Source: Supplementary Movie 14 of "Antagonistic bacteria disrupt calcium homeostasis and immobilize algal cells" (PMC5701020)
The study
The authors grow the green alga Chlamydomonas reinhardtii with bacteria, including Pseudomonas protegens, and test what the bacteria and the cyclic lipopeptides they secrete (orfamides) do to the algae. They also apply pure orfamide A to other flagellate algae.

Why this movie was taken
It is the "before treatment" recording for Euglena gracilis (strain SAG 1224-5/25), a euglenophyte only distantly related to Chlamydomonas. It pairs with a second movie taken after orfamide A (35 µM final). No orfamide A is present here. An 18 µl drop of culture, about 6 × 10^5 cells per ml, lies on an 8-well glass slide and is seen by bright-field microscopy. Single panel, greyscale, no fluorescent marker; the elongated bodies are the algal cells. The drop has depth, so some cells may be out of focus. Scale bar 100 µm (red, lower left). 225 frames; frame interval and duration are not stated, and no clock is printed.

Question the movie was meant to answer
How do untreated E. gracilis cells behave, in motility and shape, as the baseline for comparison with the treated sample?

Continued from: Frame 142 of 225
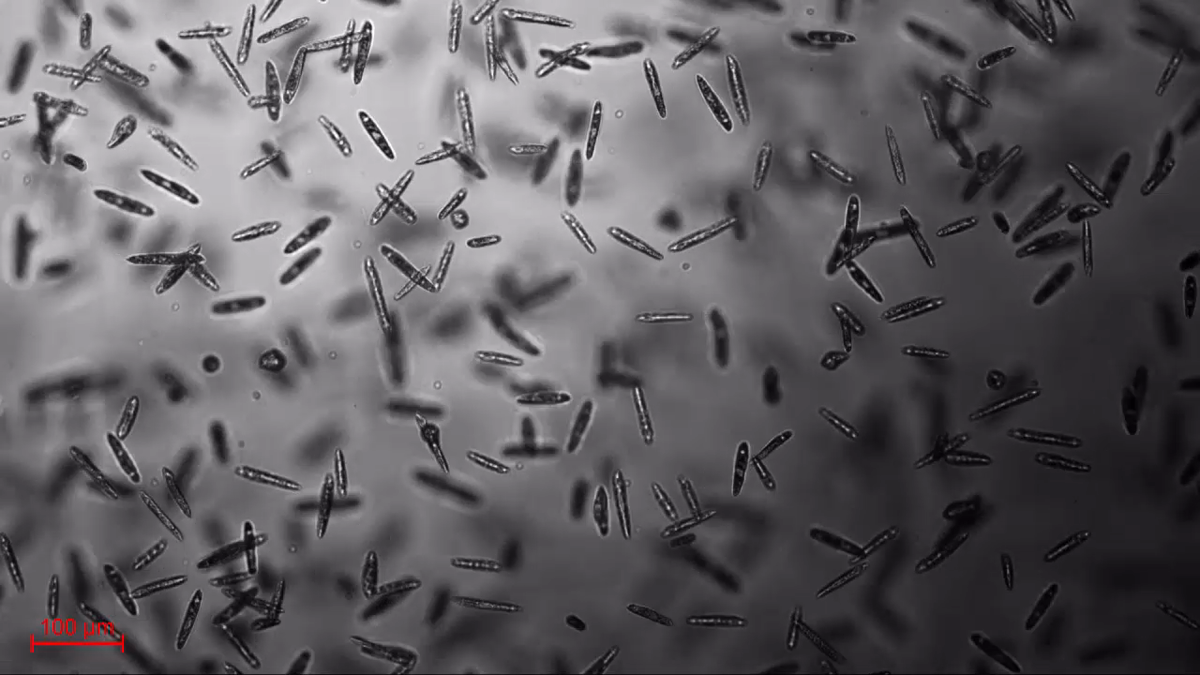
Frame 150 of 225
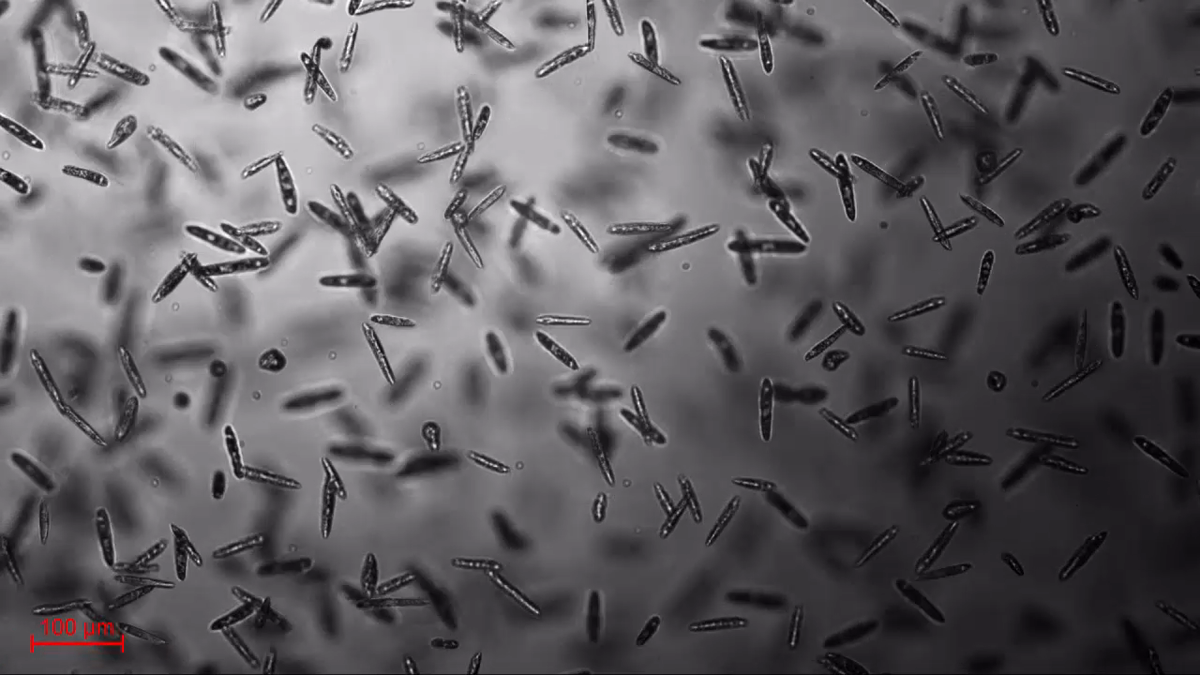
A settled *E. gracilis* spindle rounds up without having swum. To the right of the teardrop cell, a horizontal spindle that had lain on the glass since early in the recording, about 50 µm long and 9 µm wide at frame 130, shrinks to roughly 30 µm by frame 145 and 25 µm by frame 150, becoming a stout bean about 15 µm across. It stays in focus and in place, and it widens as it shortens, so metaboly by sliding pellicle strips fits and tilting does not. A swimmer crosses one end of it meanwhile; contact as a trigger is only a guess.

Elsewhere a striking outline proves to be two cells. In the left-centre of the drop, what looked at frame 142 like a spindle with a swollen upper end separates: a full-length spindle slides off up and to the left, roughly 100 µm by frame 150, leaving the knobbed cell, round with a short stub, in place. That one was overlap.

Above the dark rounded cell, swimmers cross settled spindles without stopping. The teardrop and dark rounded cells hold position, and no swimmer clearly rounds up.

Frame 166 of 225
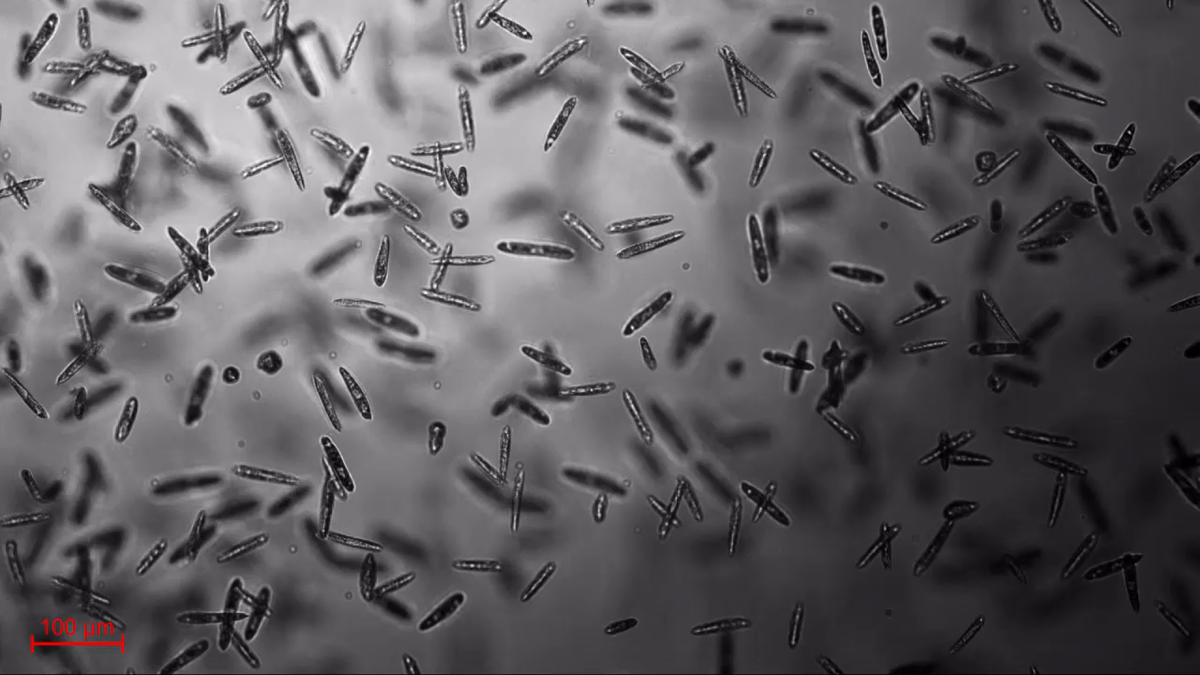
The untreated *E. gracilis* cells keep swimming as extended spindles, and temporary groups come apart again, so contact does not leave them stuck together. Above the dark rounded cell, four crossing spindles disperse by about frame 160, leaving only the one that had been stationary all along. A short spindle then crosses a settled, inverted-V pair nearby without stalling, covering roughly 90 µm in eight frames.

Two small round bodies beside the dark rounded cell help separate swimming from flow. They may be rounded cells or non-cellular particles, and one drifts only 10–20 µm while a spindle passes it and covers about 140 µm in ten frames. Flow is therefore weak here. This body has also become sharper than when first seen as a blurred dot, so it is probably sinking toward the glass. During the crossing the spindle seems to carry a bulb at first one end, then the other, which is overlap and not metaboly.

Near the upper middle, a passing spindle slides over a rounded cell that has been there since the start, then lies against a short, compact cell, so that the two form a U by frame 166. The settled spindle that had become a bean stays short. No swimmer is clearly seen rounding up.

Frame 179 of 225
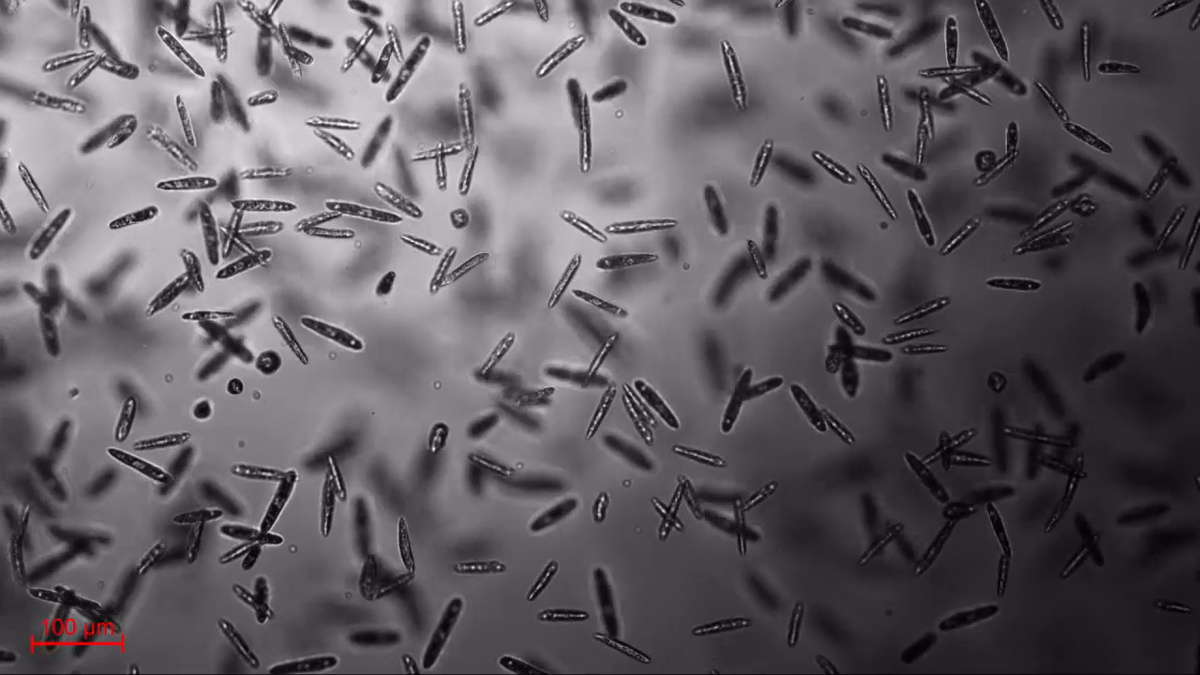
One untreated *E. gracilis* cell now lengthens in place while another shortens, but neither is clean evidence of metaboly. The U-shaped outline near the upper middle breaks up by frame 168, when the passing spindle leaves its short neighbour. The short cell left behind grows from about 30 µm to about 50 µm by frame 179 beside a stationary spindle, its lower end staying put. It becomes slimmer and less dark as it does so, which fits a cell attached at one end tipping flat onto the glass; re-extension by metaboly remains possible. The rounded cell below it stays round.

Up and to the right of the dark rounded cell, a tapered cell shortens from about 55 to 25 µm while drifting only 20–25 µm. It looks stouter and darker, fitting metaboly, but turning end-on would also darken it. The settled bean to the right of the teardrop cell, by contrast, begins to lengthen again, from about 25 to 30 µm, while flat and in focus, as metaboly would do.

Swimming is unimpaired: a spindle leaves one of the small round bodies and travels roughly 170 µm nearly straight, while the body barely moves. Most cells remain extended swimmers.

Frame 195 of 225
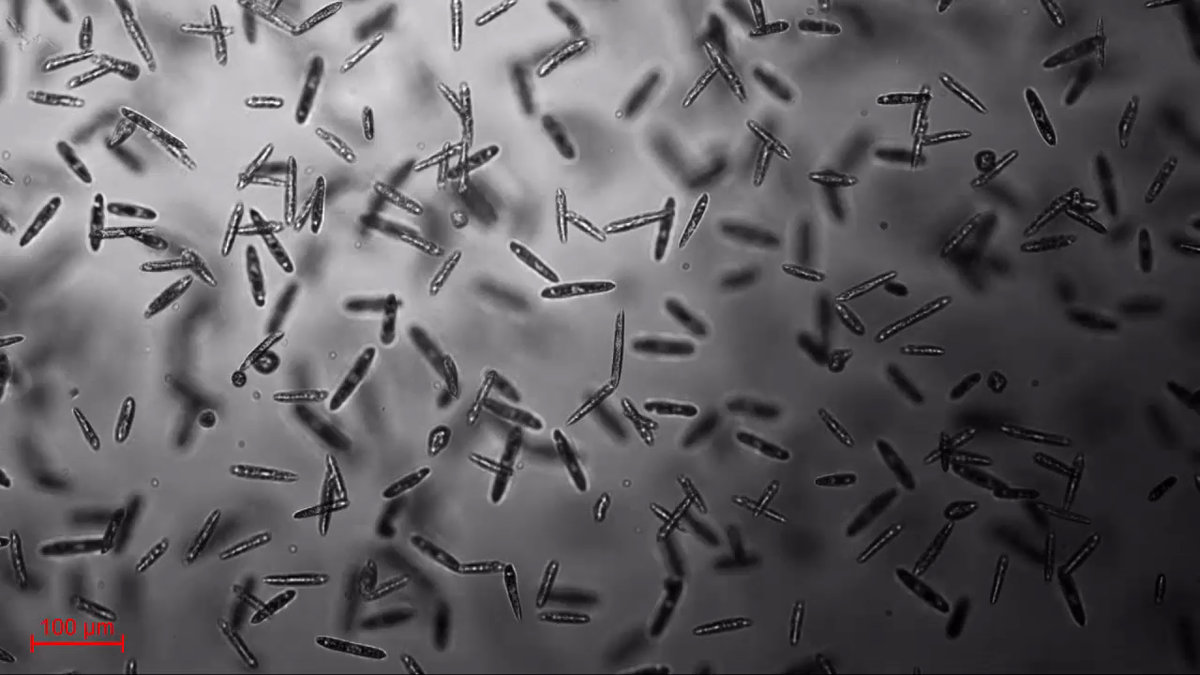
The untreated *E. gracilis* cell that had shortened up and to the right of the dark rounded cell lengthens again, so its compact form was brief. It goes from about 25 to 40 µm by frame 182, looks shorter again near frame 187, then reaches roughly 55 µm by frame 190 and stays near that length, while drifting only about 40 µm. As it lengthens it becomes slimmer and less dark. Re-extension by pellicle-strip sliding would do this, but the to-and-fro change in length fits better a cell held near one place and rocking between end-on and flat.

The settled bean to the right of the teardrop cell also extends, to a straight rod of about 40 µm by frame 195. It lies flat and sharp throughout, so here metaboly running in reverse is the likely cause: rounding of a settled cell can be undone.

Beside the tapered cell, a spindle leaves a stationary partner and swims about 230 µm at a fairly steady pace, tilting as it goes, to cross the dark rounded cell. Its tip then meets a small round body, giving a stalked outline by overlap. The rounded and teardrop cells stay put. Swimming continues in unrelated directions, with no general rounding.

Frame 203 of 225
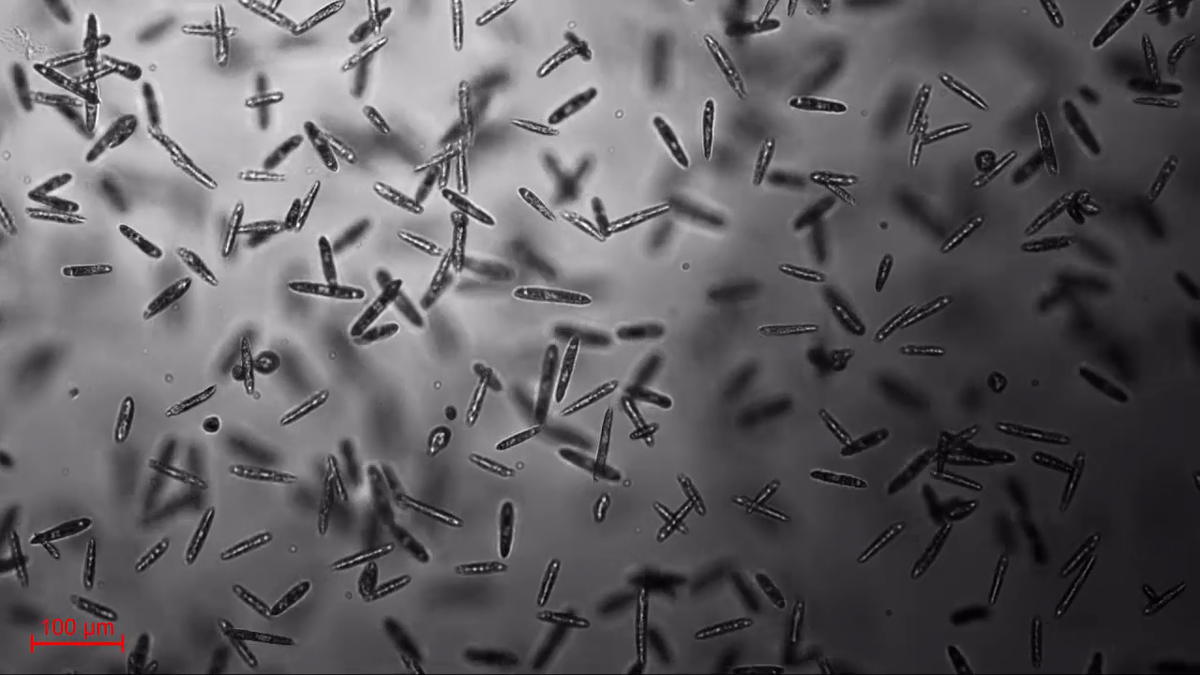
The untreated *E. gracilis* cells keep swimming, and two show how a spindle can look round without rounding up. To the right of mid-drop, a short dark cell becomes a compact dot by frames 198–200, then a spindle of roughly 40 µm by frame 203, barely shifting meanwhile. The dot is about as narrow as a spindle's waist, whereas a rounded cell of equal volume should be wider. The cell probably pointed end-on through the drop, then tipped flat. Up and to the right of the dark rounded cell, the tapered cell that had just lengthened is short and dark again, about 25 µm at frames 200–201. Repeated shortening on the spot further favours tilting over metaboly for that cell.

Beside the dark rounded cell, the stalked outline comes apart: the spindle pivots, then swims about 80 µm away, leaving both round bodies in place. A second spindle advances roughly 95 µm to cross the same small body, so neither becomes stuck. The rounded and teardrop cells hold position, and no swimmer clearly rounds up.

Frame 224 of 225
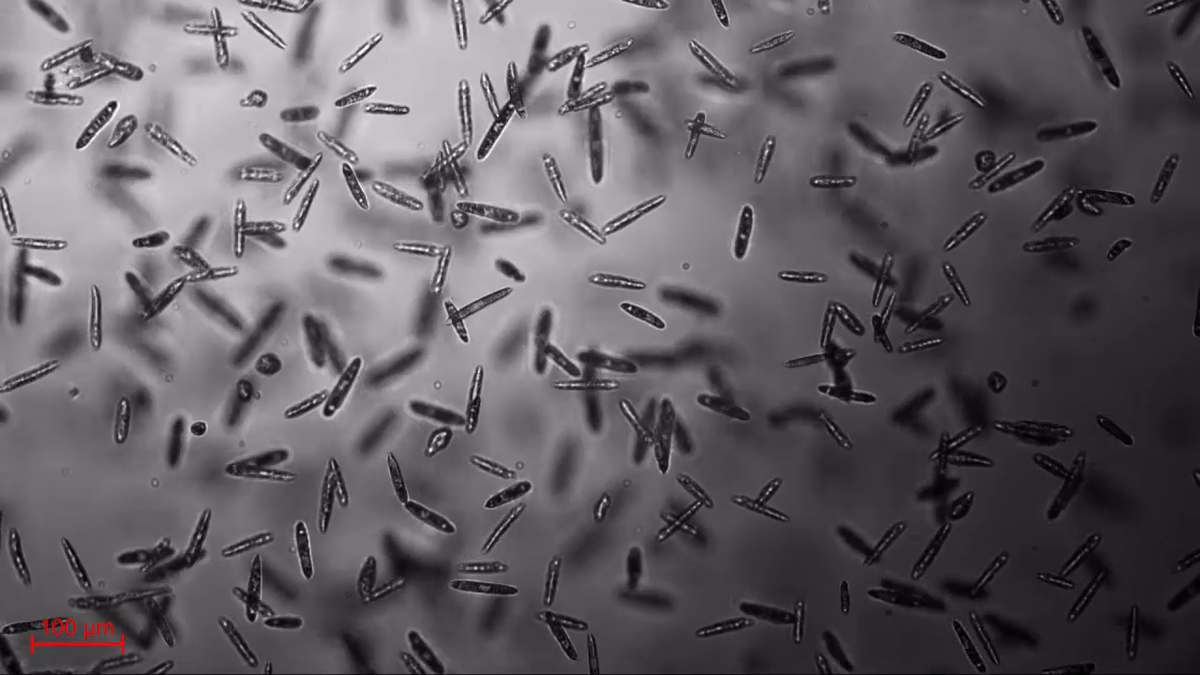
The untreated *E. gracilis* cells remain active to the end of the recording, and a settled one folds up again. The rod to the right of the teardrop cell, about 40 µm long at frame 205, curls by frame 218 into a ring-like body with a short tail, less than 30 µm across, without leaving its place. This is its second compaction, so one untreated cell can round, re-extend and round again.

Near the middle of the drop, a long spindle of roughly 80 µm advances for about 70–80 µm over 21 frames, while its axis tilts by some 30°. It is far slower than typical swimmers; its flagellum may pull weakly, or drag near the glass may slow it. A settled pair just above keeps its angled arrangement, arguing against flow. A rounded cell above that pair is exposed by frame 207 as a spindle moves off it, then stays put while other cells cross. Beside the teardrop cell, an apparently bent spindle at frame 213 separates by frame 217 into a stationary cell and a departing one, so overlap again mimicked bending.

Two to three times as many cells now hold still as in the first third of the recording. The baseline is therefore mostly extended spindles, many swimming and a growing share settled, with no general rounding or arrest.

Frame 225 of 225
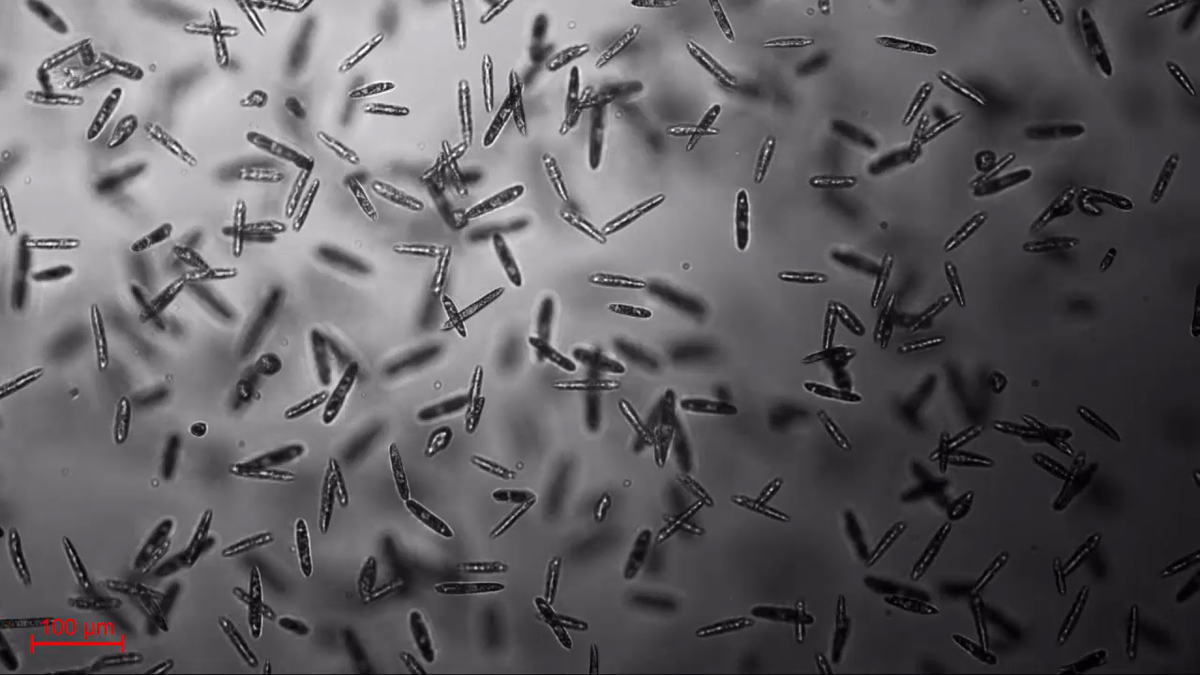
The untreated *E. gracilis* cells are still swimming as extended spindles in the last step, so the recording ends without arrest or general rounding. Free swimmers advance about 13–17 µm, while the teardrop cell, the dark rounded cell and the settled angled pairs keep their places.

Just right of the cluster of crossed spindles, beside a small rounded cell, one spindle swings its axis by roughly 30° while staying about 65 µm long, which fits a cell rolling on a helical path. A blurred spindle there now lies partly across the rounded cell and looks as if it has a bulbous end, again through overlap. Below, a blurred body of about 35 µm is replaced by a sharper spindle of about 60 µm. If it is the same cell, it probably tipped into the focal plane, since metaboly would be unlikely to lengthen a cell so much in one frame step.

The comparison after orfamide A therefore needs persistent rounding of many cells, or lost motility among swimmers. A few settled cells changing shape, steady settling, overlap and tilting are already present without it.

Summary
*Euglena gracilis* keeps its spindle shape with a flexible pellicle and, from other work, swims by pulling itself along with one anterior flagellum on a helical path while rolling (PMC8075587); the flagellum is not resolved here. The untreated cells were already mostly extended spindles at frame 1, and by frame 19 nearly all had changed position. Swimmers followed independent, nearly straight or gently curved paths through the depth of the drop, typically 10–17 µm per frame, with unevenly spaced frames. Their axes rocked as they went, which fits helical rolling. A minority stayed in place, and this group grew: two to three times as many cells held still after frame 190 as before frame 80, nearly all extended. Some fixed cells pivoted, so immobility did not mean inactivity. Clear shape change was confined to a few settled cells. One spindle, still since frame 1, became a lemon (frames 64–79), came loose, lengthened again and resettled by frame 109. Another shortened from 50 to 25 µm (frames 130–150), extended to 40 µm and curled up again by frame 218. Apparent bends and shortenings in swimmers could mostly be explained by overlap or tilting. Motility continued to frame 225.

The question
Untreated *E. gracilis* cells are predominantly elongated spindles, many swimming actively and a growing share settled on the glass, with a few rounded or shape-changing cells among the settled ones. The movie answers this clearly in qualitative terms: frames 1, 53, 133, 179 and 225 show the extended form prevailing, while frames 19–61 and 142–225 show sustained swimming. Rounded cells near fixed positions at frames 1 and 225 show that the baseline is not zero, and the settled cells show that rounding can be reversible. Quantitatively the answer is partial: without a frame interval, absolute speeds are unknown, and overlap and depth prevent exact fractions. The movie alone cannot show an orfamide A effect; that needs the paired recording, scored for persistent rounding and immobility separately and at a matched time after the drop was laid down.

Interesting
First, extended swimmers settle without rounding, and the settled number rises steadily from about frame 80 while specks on the glass stay in focus. I am confident of the rise, less of the exact factor. Gentle adhesion or gliding at the glass is likely. Focal stacks over time on coated and uncoated glass would test it.

Second, metaboly appears in cells held at the surface and not in free swimmers: the lemon cell, the cell that rounded twice, and a knob-and-stalk cell that became round and then teardrop-shaped (frames 53–81). In other work *E. gracilis* often shows metaboly under confinement (PMC8075587), and a cell nearing division alternates between fat spindle and sphere (PMC8537169). Contact with the glass as the trigger is a guess; high-magnification imaging of pellicle strips in settled and free cells, with nuclear staining, would separate contact, division and stress.

Third, a dumbbell of two equal lobes kept its waist from about frame 46 to at least frame 190 while turning slowly. I think it is two cells joined end to end, possibly daughters late in division, but one constricted cell is not excluded. Nuclear staining or a longer recording that catches separation would decide.

